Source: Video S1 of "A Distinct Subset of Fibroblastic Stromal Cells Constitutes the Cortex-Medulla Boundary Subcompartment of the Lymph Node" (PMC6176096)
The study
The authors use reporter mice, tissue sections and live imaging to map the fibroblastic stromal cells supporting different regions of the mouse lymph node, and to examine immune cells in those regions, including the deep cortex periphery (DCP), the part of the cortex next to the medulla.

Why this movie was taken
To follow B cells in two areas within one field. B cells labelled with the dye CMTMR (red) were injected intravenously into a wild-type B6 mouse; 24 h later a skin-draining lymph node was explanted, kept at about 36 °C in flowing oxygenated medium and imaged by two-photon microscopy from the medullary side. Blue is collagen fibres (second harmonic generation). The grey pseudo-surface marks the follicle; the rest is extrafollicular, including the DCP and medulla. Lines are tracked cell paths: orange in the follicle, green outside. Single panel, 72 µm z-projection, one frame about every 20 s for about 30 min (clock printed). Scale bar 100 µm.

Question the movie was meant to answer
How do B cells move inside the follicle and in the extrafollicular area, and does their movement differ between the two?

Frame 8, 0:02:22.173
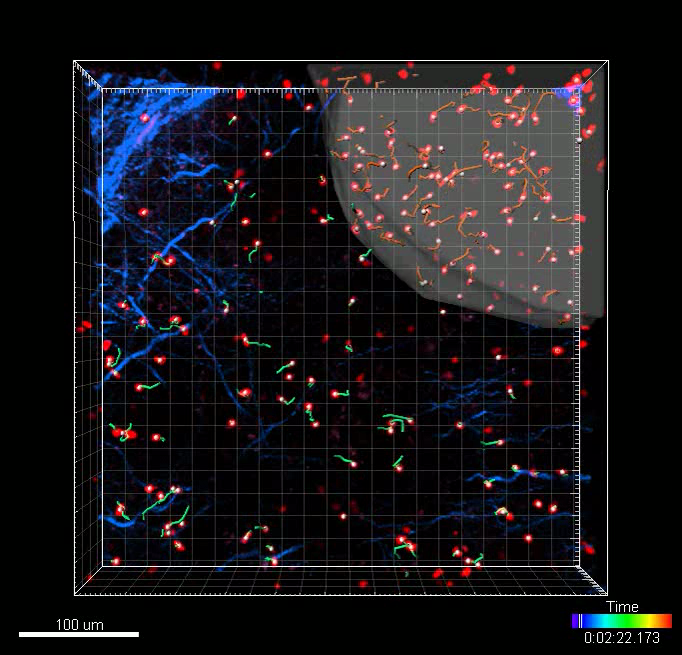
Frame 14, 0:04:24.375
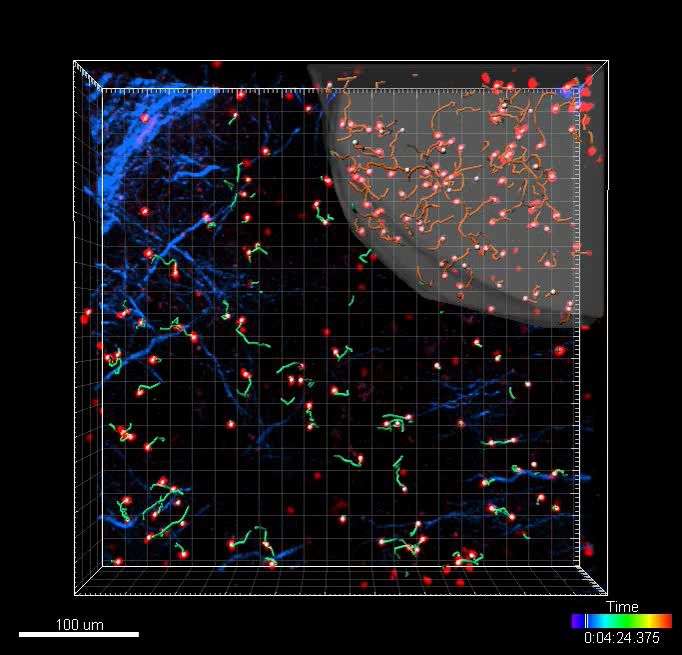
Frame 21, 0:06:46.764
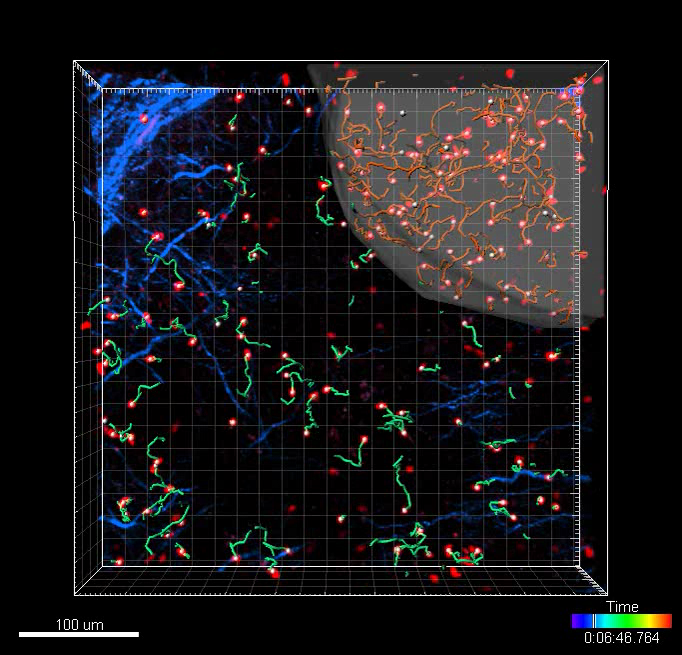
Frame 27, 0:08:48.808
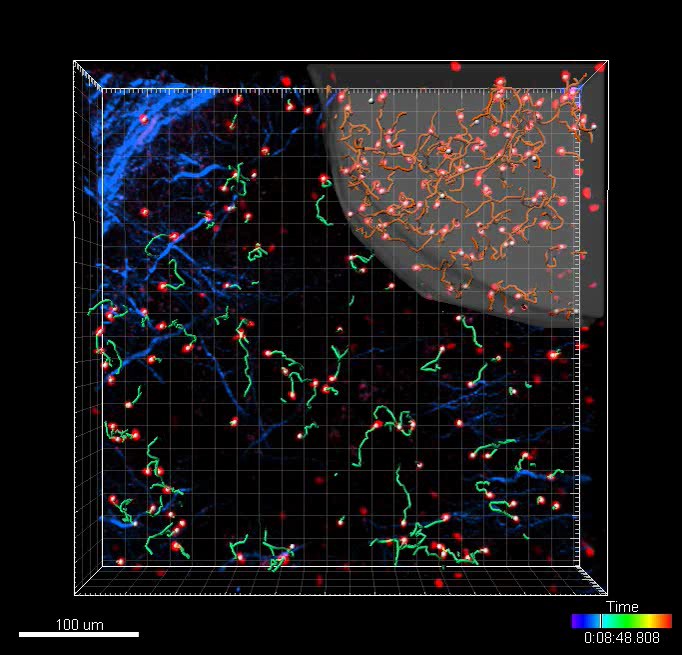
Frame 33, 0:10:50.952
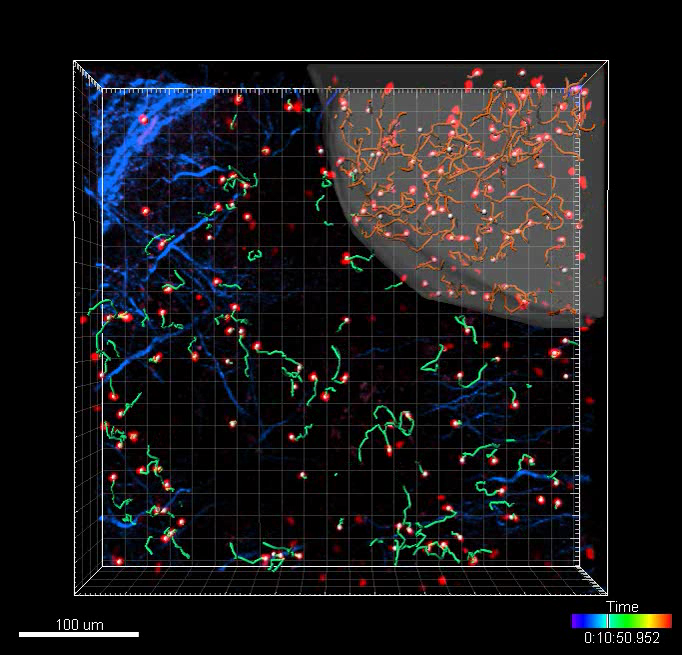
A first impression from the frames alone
A persistent extrafollicular patch where B cells arrive, loop and leave for the whole half hour. Seen: short parallel paths form here by frame 6, a star-shaped tangle by frame 19, large loops in frames 26-39, a tight zigzag in frames 42-52, another small ring in frames 63-73, and crossing paths up to frame 91. Cells also leave it, so it is not simply one trapped cell. The notes describe a local circling group inside the follicle and one on a collagen strand, but not this site. Established: B cells crawl on stroma and slow near antigen-bearing cells or chemokine sources. Inference: the patch may be a stromal node, a resident macrophage or dendritic cell, or a vessel wall that repeatedly captures passing B cells. It would be a micro-niche outside the follicle, in or near the deep cortex periphery.

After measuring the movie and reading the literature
Busy B-cell patch looks like a chance cluster
A small patch outside the lymph node follicle kept about six B cells wandering and looping for most of half an hour, but patches this busy turn up just as often when the cell paths in this movie are scattered at random, so it gives no evidence of a special B-cell niche.

Two tests the niche idea needs cannot be run here: depth (the movie is a 72 µm projection) and a label for stroma, macrophages or vessels. The tests that can be run mostly came out against it.

The first reader pointed to a patch about 40 µm wide, below the follicle, where B cells seemed to arrive, loop and leave for half an hour. That activity is there. It involves about six cells by eye: three present from the start and three arrivals, with some identities uncertain where cells dim in frames 29-41. Occupancy declines from 79 to 43 cell-frames between the first and last third.

Is the place special? Among 236 extrafollicular tracks, nine touch the patch. It holds about three times the median occupancy but ranks eighth among separated busy sites. Visits are ordinary for busy discs, and cells are not slower (6.4 against 5.6 µm/min). Dwell is long (90th percentile) and the patch stands out from its surroundings (98th), which is probably why it caught the eye.

I scattered the tracks at random. Had the site been named in advance, its occupancy would have P of 0.01 to 0.04. But it was picked from the whole field, and a disc this extreme appears in at least 95% of random maps. One objection is that confinement caused by the patch travels with its tracks. So I rebuilt the maps without them: 90% still contain a disc as busy and as isolated, and the seven patch tracks are no more confined than the rest (P=0.92). Planting eight tracks at one site was detected in 40 of 40 runs, four in 6 of 40. A strong niche is therefore disfavoured; a weak one is not excluded.

The paper already describes ordinary behaviour that could produce such tangles: outside the follicle, B cells move more slowly, turn more and gain less ground, and mostly touch stromal cells (Figure 7). That overlap of such walks makes this tangle is my inference. Video 3 has a comparable pocket edged by stroma, so a stromal pocket is the leading rival, but that site was also selected afterwards.

The nearest published result is T-cell hotspots, which exceeded a null model in 37 of 41 fields (PMC4798282). This patch, one site in one movie, does not exceed its null, so nothing new is demonstrated. The useful next step is 3D tracks over many fields with stromal, macrophage and vessel labels.

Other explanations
1. Local stromal pocket or node holding cells (about 15%). For: a similar pocket edged by stroma in Video 3; a fine collagen strand fades out at the patch edge; high B cell-stroma contact in Fig 7J. Against: patch tracks are not more confined and occupancy is unremarkable after allowing for choice of site. No stromal label, so not directly tested.
2. Macrophage, dendritic cell or vessel exit site (about 4%). For: two arriving cells meet and stay together around frames 76-81. Against: no slowing; stationary dim red-blue blobs nearby lie outside the patch; arrivals crawl in. No label, so not directly tested.
3. Overlap of different depths, or linking errors (about 3% as the whole account; likely contributors). For: cells dim and lose their spots in frames 29-41; 9 tracks for about 6 cells. Against: bright cells appear to meet and turn at shared points. Depth cannot be read from this rendering.
4. Drift or splices: collagen looks fixed; frame differences are even apart from a bump every 12 frames, probably video key frames. Not a cause.

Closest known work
Nearest: PMC4798282 (opened, hotspot passages). T cells in lymph nodes visit hotspots more than a null model predicts, in 37 of 41 fields, and move differently there. Same kind of claim; differs in cell type, 3D tracks, many fields, and in exceeding its null, which this patch does not.
PMC6176096 (opened): same movie and general behaviour; no local sites mapped.
PMC9715433 (opened, hot-spot passages): T and B cells share hot spots for crossing the stromal sheath of high endothelial venules; labelled vessels, a different process.
PMC4755752 (not opened, abstract only): stromal LPA regulates confined T-cell motility.
Left as new: nothing demonstrated.

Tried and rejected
Slowing: none. Excess turning: 69th percentile only. Stronger confinement of patch tracks: none, P=0.43-0.92, 7 tracks. Inward drift: 86th percentile, unconvincing. Re-used trails: not above rotation null at the patch (P=0.98); one of six other discs (near x=136, y=435) was above it and was not followed up. Hidden collagen or a stationary bright cell inside the patch: none in a low-percentile projection. Red-on-stroma excess in Video 3: P=0.29, 2D and low power. 
Against my reading: dwell 90th percentile, contrast 98th, single-site P=0.01-0.04, visit hot spots over the whole field 6.1% against 3.3% with the uniform null, which falls to 3.0% against 3.0% once regional density is kept.

